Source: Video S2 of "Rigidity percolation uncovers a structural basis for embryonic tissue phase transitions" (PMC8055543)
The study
The authors image the zebrafish blastoderm around the onset of its spreading (doming), map which cells touch which, analyse the resulting networks with rigidity percolation theory, and compare them with tissue viscosity measured by micropipette aspiration.

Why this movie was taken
It is the wild-type example of the network analysis. Left: 2D confocal section of the central blastoderm (deep cells), with nuclei (H2B-GFP) shown blue, membranes (membrane-RFP) black and interstitial fluid (injected fluorescent dextran) cyan. Grey lines join the nuclei of cells scored as in contact, meaning no fluid between them. Right: the same network after computed rigidity analysis: floppy areas grey, rigid areas green, largest rigid cluster (Giant Cluster) red, second largest orange. A coloured label at the top gives the authors' classification of each time point. One frame every 3 min; the printed clock runs from -60 to 60 min, with 0 the onset of blastoderm spreading. Scale bar 50 µm.

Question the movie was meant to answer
How do the cell contact network and its rigid and floppy regions behave over this period, and how are they arranged in space?

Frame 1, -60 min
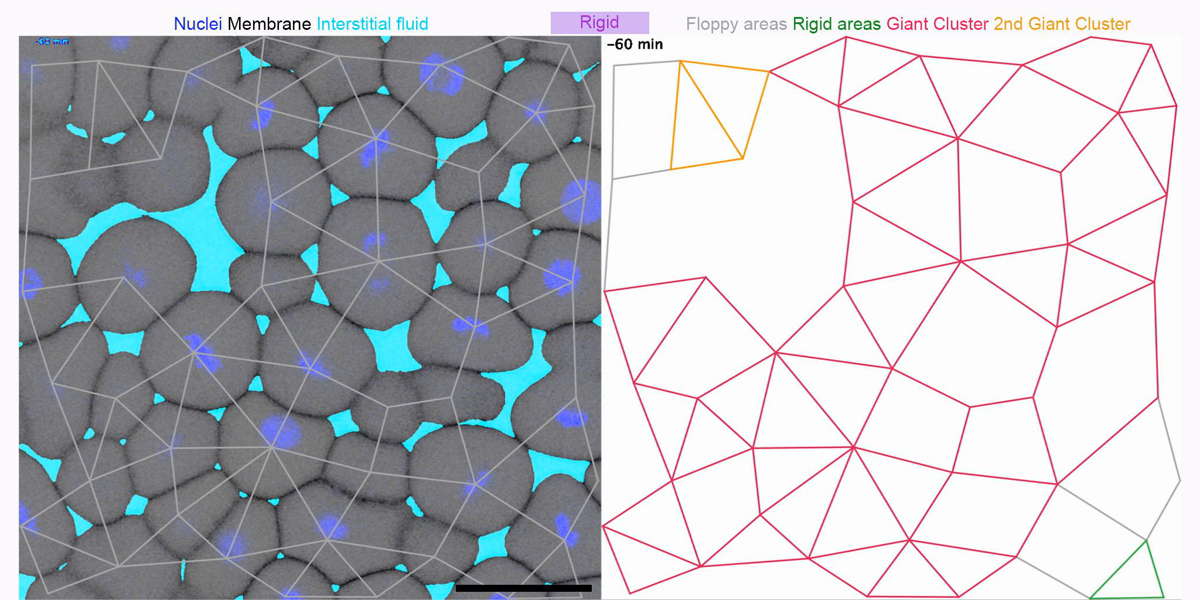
The zebrafish blastoderm at this stage is a mound of deep cells on the yolk, held together by cadherin-based adhesion, with interstitial fluid filling the spaces where membranes do not meet. The cells still divide in cleavage rounds, which lose their synchrony around these cycles (PMC13680386), and as a cell rounds up for mitosis it tends to lose contact with its neighbours. The experiment asks how these local contacts add up to tissue mechanics. In rigidity percolation, each contact constrains how cells can move past one another, so a small change near a critical value, about four contacts per cell (PMC13278970), can switch the whole network between floppy and rigid.

An hour before spreading, the tissue is classified as rigid. Most cells press against several neighbours along flattened interfaces, and fluid fills only about 7% of the section, in corner pockets and a few larger pools. Cells away from the edge average about 4.4 scored contacts, and one Giant Cluster spans nearly the whole section. Rigidity is not uniform: around the largest fluid pool, cells lack contacts, and a small second cluster is joined to the rest only through a shared cell and floppy links. Many cells are dividing, with condensed, plate-like chromatin and one apparent anaphase pair, yet they keep enough contacts for the network to stay rigid. Whether this survives the coming divisions is the open question.

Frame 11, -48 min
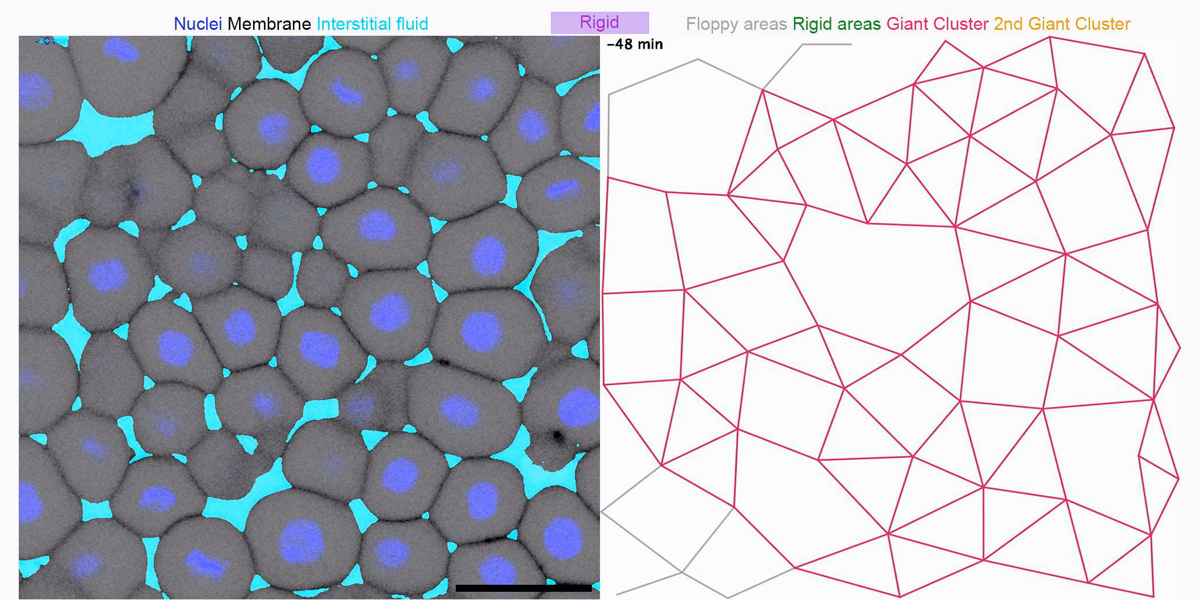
The deep cells pass through a round of division and come out of it still mechanically connected. The mitotic figures of an hour before spreading give way to compact, irregular nuclei, probably reforming after division, and then to larger round ones in more numerous, smaller cells. A few cells still carry metaphase-like plates, so division is only loosely synchronous.

The daughters evidently re-establish contacts within minutes, probably by renewed cadherin adhesion flattening their shared interfaces. Fluid pools are short-lived. The largest one widens until it holds nearly half of all the fluid at -57 min, and by -54 min it is split into small remnants, so fluid falls from about 7% to 5% of the section. Another opens mid-tissue at -51 min and by -48 min is largely filled by small cell profiles. In both cases cells may have moved in or neighbours may have shifted in depth.

The rigid network shown was computed at -51 min and is unchanged here. Its Giant Cluster surrounds the second pool, and the separate second cluster is gone. Floppy links persist only at two edges, where truncated neighbourhoods may contribute. So rigidity survives this round, tolerating local gaps while enough contacts remain around them.

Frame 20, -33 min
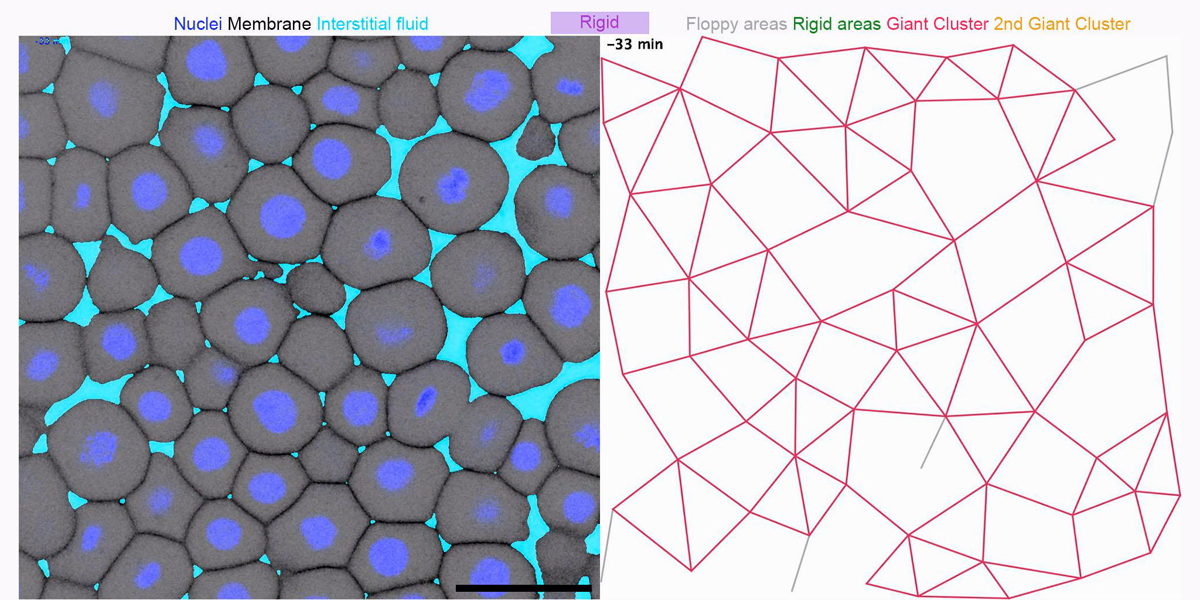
The deep cells spend most of this interval in interphase, then begin another loosely timed round of division, and the tissue starts to open where they round up. At -39 min most cells have large round nuclei and broad shared interfaces. By -36 min one cell has rounded up with a metaphase plate, and by -33 min it has cleaved across the spindle axis into two daughters still touching each other. Nearby cells now carry condensed chromatin, and fluid has widened around these rounded cells, probably because cortical tension rises in mitosis and outcompetes adhesion. Regions with fewer dividing cells stay tightly packed.

Contacts are also gained: a small cell profile sitting in fluid at -39 min, attached by a single floppy link, is wedged among neighbours by -36 min.

The Giant Cluster, recomputed at -39 min, again spans almost the whole section, with only a few dangling floppy links. It predates the new gaps, so it cannot show whether they weaken the network.

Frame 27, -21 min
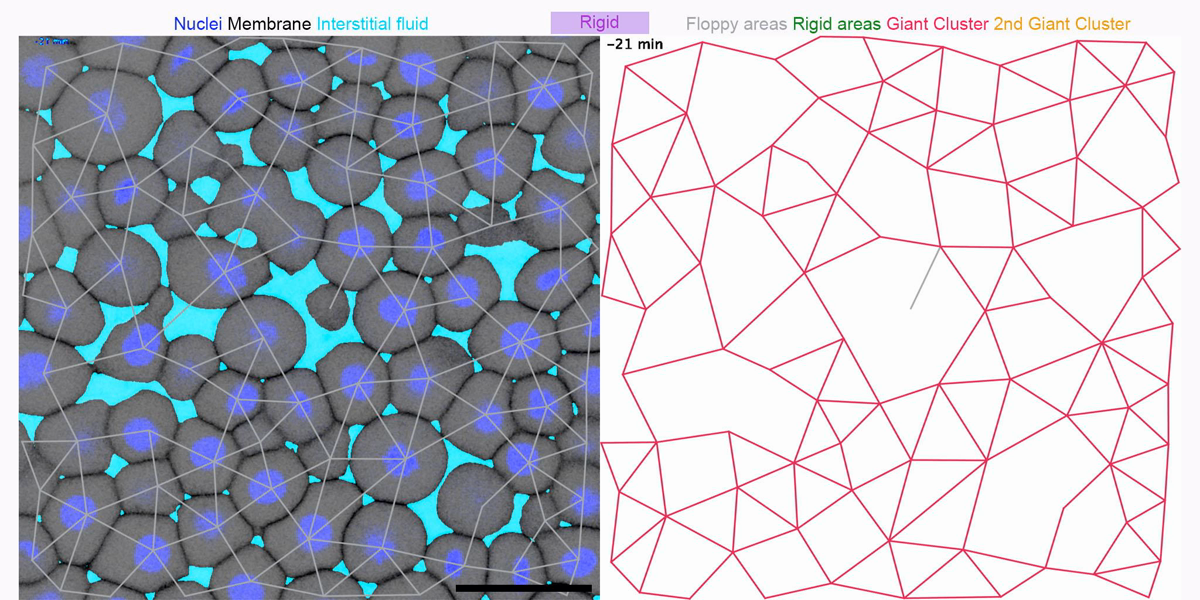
The deep cells divide in a spreading wave of mitoses, and gaps open beside one group of cells as they close beside another. One large cell cleaves between -30 and -27 min, when fluid around it is widest; by -21 min much of that gap has closed. Its neighbour holds a metaphase plate through -24 min and is replaced by -21 min by two nuclei set along the expected spindle axis. On this later-dividing side, small fluid pockets widen and merge into large mid-tissue pools. Many cells bordering them at -21 min already have interphase-like nuclei, so separation there outlasts mitosis, probably because daughters take time to re-adhere.

The network recomputed at -21 min answers the question left open at -33 min: these gaps have not broken rigidity. The Giant Cluster takes in almost every scored cell, and the only floppy link ends on a small cell profile in the central pool. The floppy chain seen at one edge at -30 min is gone. Cells away from the edge still average about 4.4 contacts, not clearly different from -30 min and above the threshold of about four found in other work on this tissue (PMC13278970). Large contact-free openings now interrupt the cluster, though, so its margin is probably thinnest around their rims.

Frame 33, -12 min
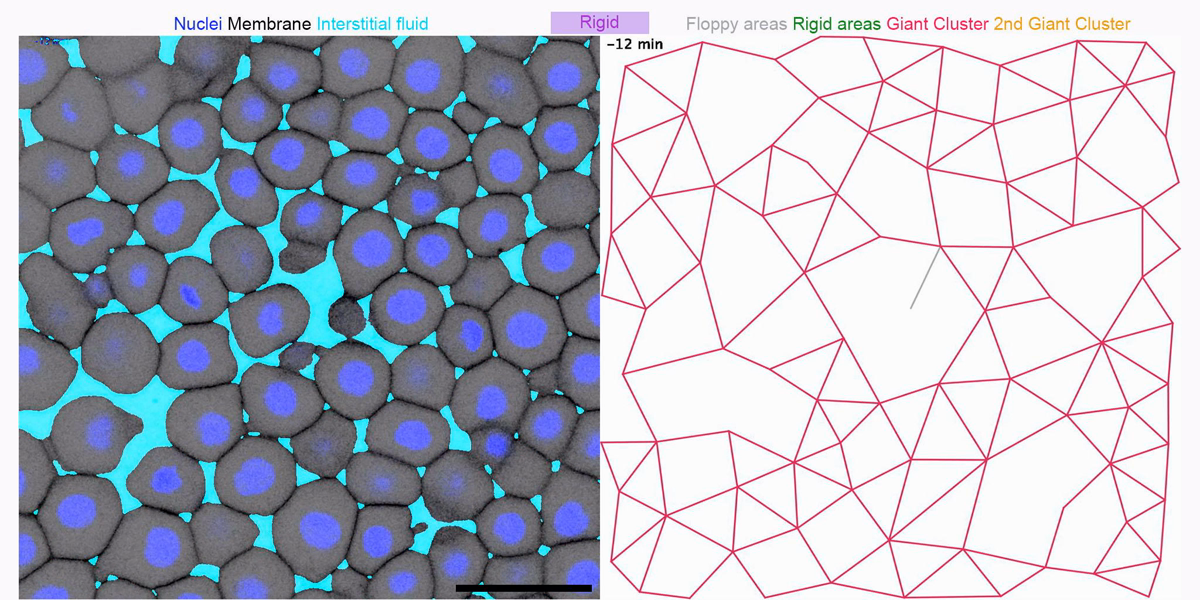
The deep cells lose contact unevenly: gaps close in some regions and persist or merge in others. The large fluid openings bordering the central pool's far side, away from the large left-hand pool, have mostly closed by -12 min, and most cells there have large interphase nuclei and flattened shared interfaces. On the left-hand side fluid keeps widening, so the section as a whole gains a little, from about 8% to 9%.

Mitosis continues around the persistent pools. One large rounded cell has irregular condensed chromatin at -15 min; by -12 min two smaller cells occupy its place, one with a compact chromatin bar perpendicular to the line joining them, so they are probably new sisters. Fluid now forms connected channels past such cells, probably because repeated rounding removes contacts faster than adhesion rebuilds them there. Small cell profiles in the central pool come and go within minutes, probably as cells shift in depth.

The network and "Rigid" label still date from -21 min, so whether these looser regions remain rigid is untested.

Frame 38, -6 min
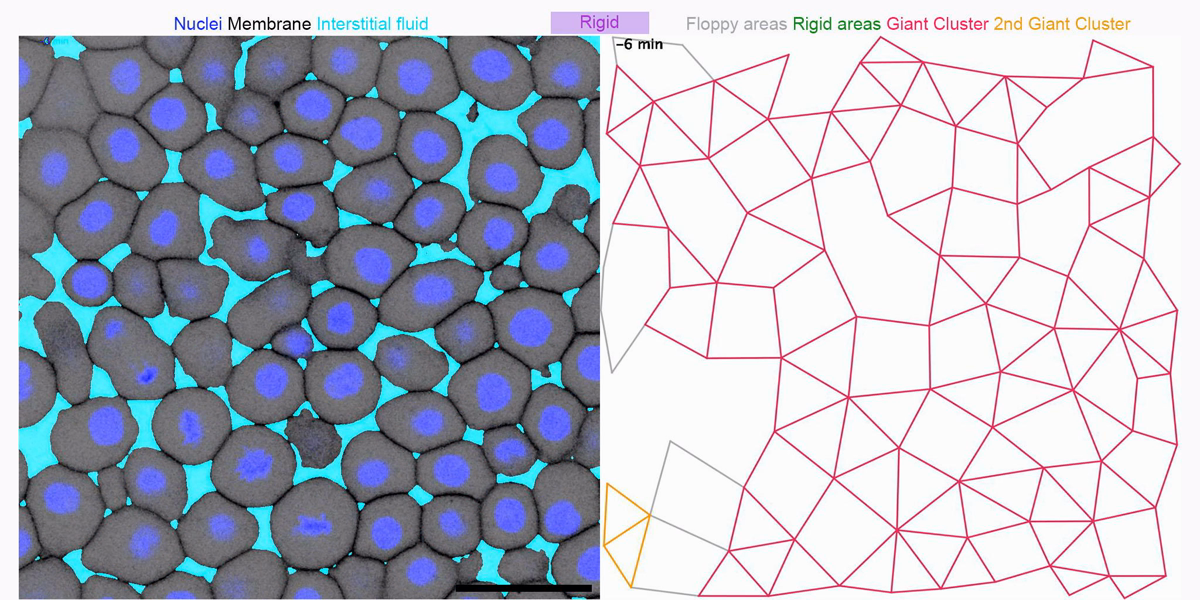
The deep cells now lose rigidity locally, around the large left-hand pool, while most of the tissue stays connected. The network computed at -9 min answers the question from -12 min: the Giant Cluster still spans most of the section, so the label remains "Rigid", but a small corner patch has become a separate second cluster, joined to it only by floppy links. One of these routes runs through a lobed cell bordering the pool, with just two scored contacts, too few to lock it in place. Truncated neighbourhoods at the edge may exaggerate this loss.

Division continues beside the pool. A rounded cell with a metaphase plate and only two scored contacts at -9 min is probably the elongated cell holding two separated chromatin masses at -6 min. Two neighbours now carry condensed chromatin, so further contacts may be lost. Meanwhile the central and left-hand pools break into smaller gaps and fluid widens elsewhere, so openings redistribute faster than the rigidity map, unchanged since -9 min, can show.

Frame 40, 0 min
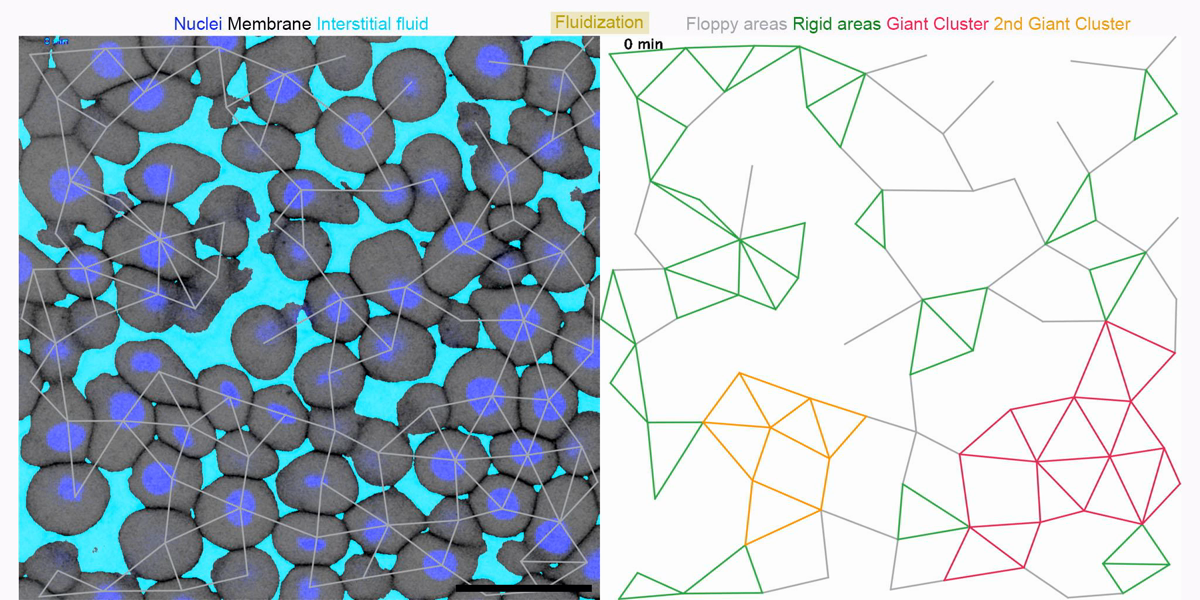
The deep cells lose tissue-wide rigidity just as spreading begins, and the authors' label changes to "Fluidization". At -3 min many cells still share flattened interfaces away from the open pools. By 0 min rounded cells border broad, connected fluid channels, many touching only one or two neighbours, and interstitial fluid rises from about 9% to 16% of the section within this one 3 min step.

In the recomputed network, cells away from the edge average about 3.6 scored contacts, against 4.4 at -9 min, which takes them from above to below the threshold of about four reported for this tissue (PMC13278970). The cells remain largely linked, and about three-quarters of links still lie in locally rigid patches, but floppy links now separate those patches. The Giant Cluster falls from about nine in ten scored cells to one in six, in the densely connected lower-right region, with a smaller second cluster to its left. Connection alone therefore no longer locks cells in place: rigid groups can move past one another.

Mitotic rounding probably contributes. The large metaphase cell of -6 min separates its chromatin by -3 min and is replaced by two probable daughters with compact chromatin bars. Yet many poorly connected cells have interphase-like nuclei, so slow re-adhesion or wider adhesion loss may also act. Maps bracket the collapse only to nine minutes, but the sudden widening of fluid suggests most contacts were lost in the last three.

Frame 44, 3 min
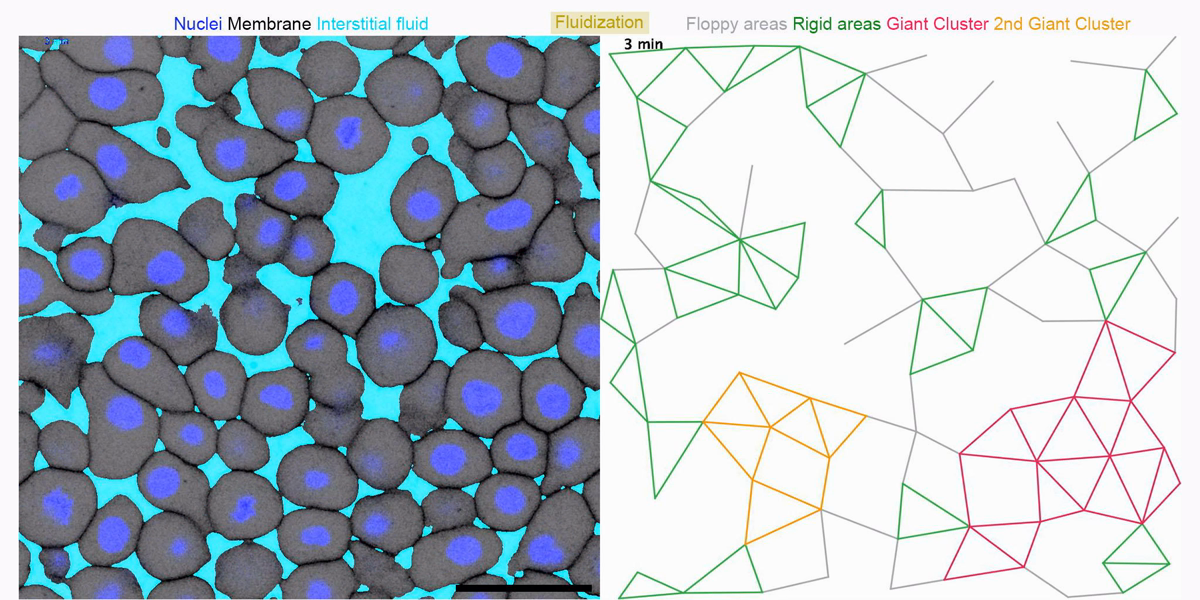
The deep cells remain loosely connected and keep shifting position, as expected of a fluidized tissue. Where a cell bridged to its neighbours near the upper middle at 0 min, a broad fluid pool now separates them, while several cell profiles occupy much of the former central pool, including an adjoining pair with interphase-like nuclei. Cells there have probably moved past one another, although shifts in depth could contribute. Toward the lower right, where the Giant Cluster lay, many cells still share flattened interfaces, so contact loss remains uneven.

Most nuclei are now round and interphase-like, and the two probable daughters with chromatin bars at 0 min have rounder, less compact nuclei. The openings therefore outlast mitosis in many cells, which supports slow re-adhesion or weakened adhesion alongside mitotic rounding. Division has not ended: one large cell beside the new pool has rounded up with irregular condensed chromatin.

The rigidity map still dates from 0 min, so it cannot show whether these rearrangements further weaken the network.

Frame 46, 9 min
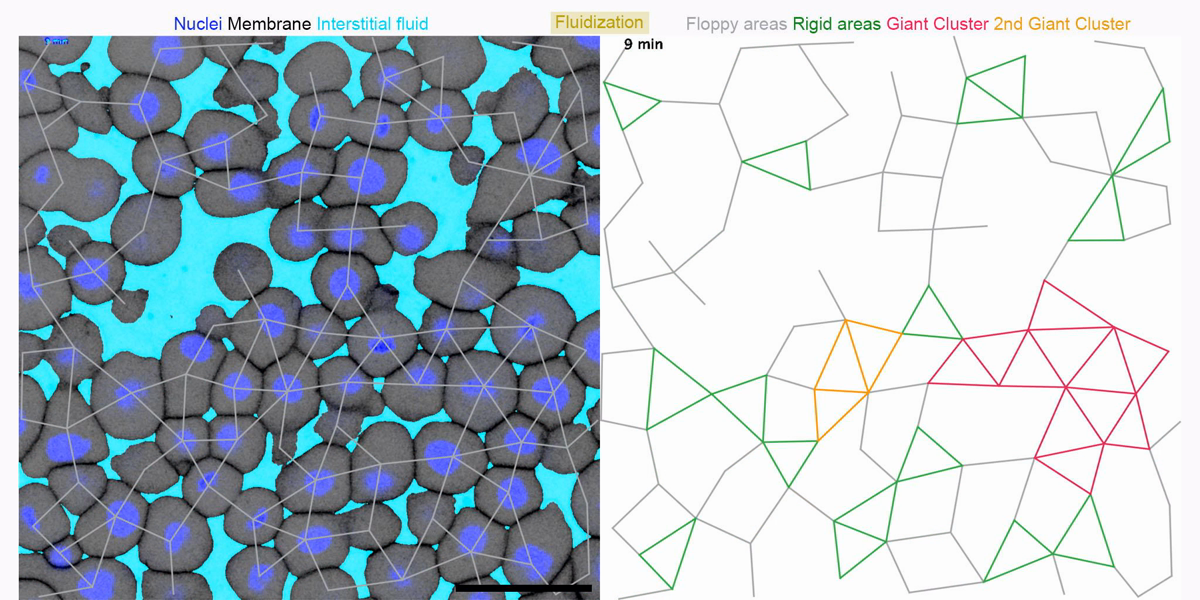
The deep cells lose still more rigidity, answering the question left at 3 min, although they have hardly fewer contacts. Cells away from the edge average about 3.6 scored contacts, as at 0 min, and fluid still fills about 16% of the section, but the share of floppy links rises from a quarter to nearly half. Below the threshold, then, where the contacts sit probably matters as much as how many there are.

The loss is strongest in the upper half, where about 60% of links are floppy: cells form chains and open loops around broad fluid pools, and the rigid strips mapped there at 0 min have shrunk to isolated triangles. With so few cross-links, those cells can probably slide or swing past one another without breaking many contacts. Lower down, cells remain more closely packed. The Giant Cluster persists as a band on the right, but the second cluster is reduced to a few cells.

The rounded upper cell of 3 min forms a metaphase plate by 6 min and is replaced by two touching probable daughters with parallel chromatin bars. Yet another cell, with a compact metaphase-like plate at 9 min, keeps several scored contacts at the Giant Cluster's edge. Rounding therefore does not always detach a cell, and many poorly connected cells are in interphase, so weak re-adhesion or local crowding differences probably also act.

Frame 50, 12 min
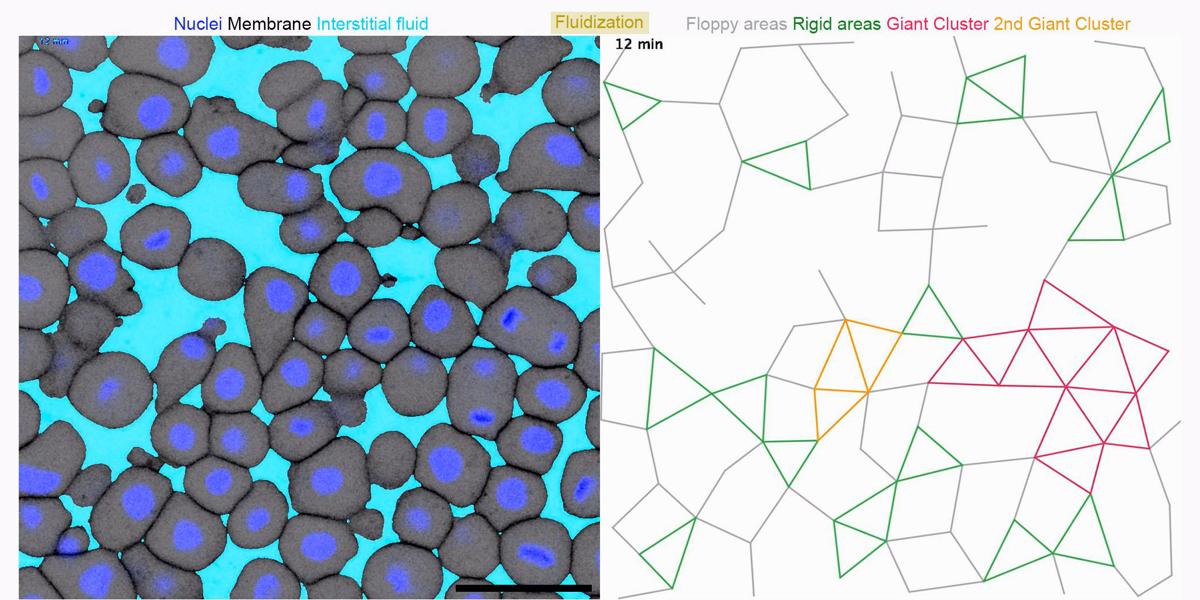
The deep cells loosen further and bring mitosis into the region that was still rigid. Interstitial fluid now fills about 17% of the section, the most so far, and the gain is in the lower half, which had stayed packed. Two highly connected cells of the 9 min Giant Cluster are dividing: one, with a diffuse nucleus at 9 min, has two widely separated chromatin masses by 12 min. Its lower neighbour has elongated, with a compact chromatin bar at one end, so it is probably in anaphase too. Both still press against neighbours, so division threatens these contacts without having removed them all. The metaphase cell of 9 min is now smaller with an oval, less condensed nucleus; it is probably one daughter, its sister lying out of plane.

Contact loss also reaches the lower left, where a large cell that had several neighbours is now rounded and mostly surrounded by fluid, though its nucleus looks interphase-like. A tapered cell nearby is probably deforming as it moves or remains attached at its narrow end.

Higher up, the sisters with parallel bars at 9 min have rounder nuclei, and a small profile now wedges between them. The map still dates from 9 min, so the Giant Cluster's survival is untested.

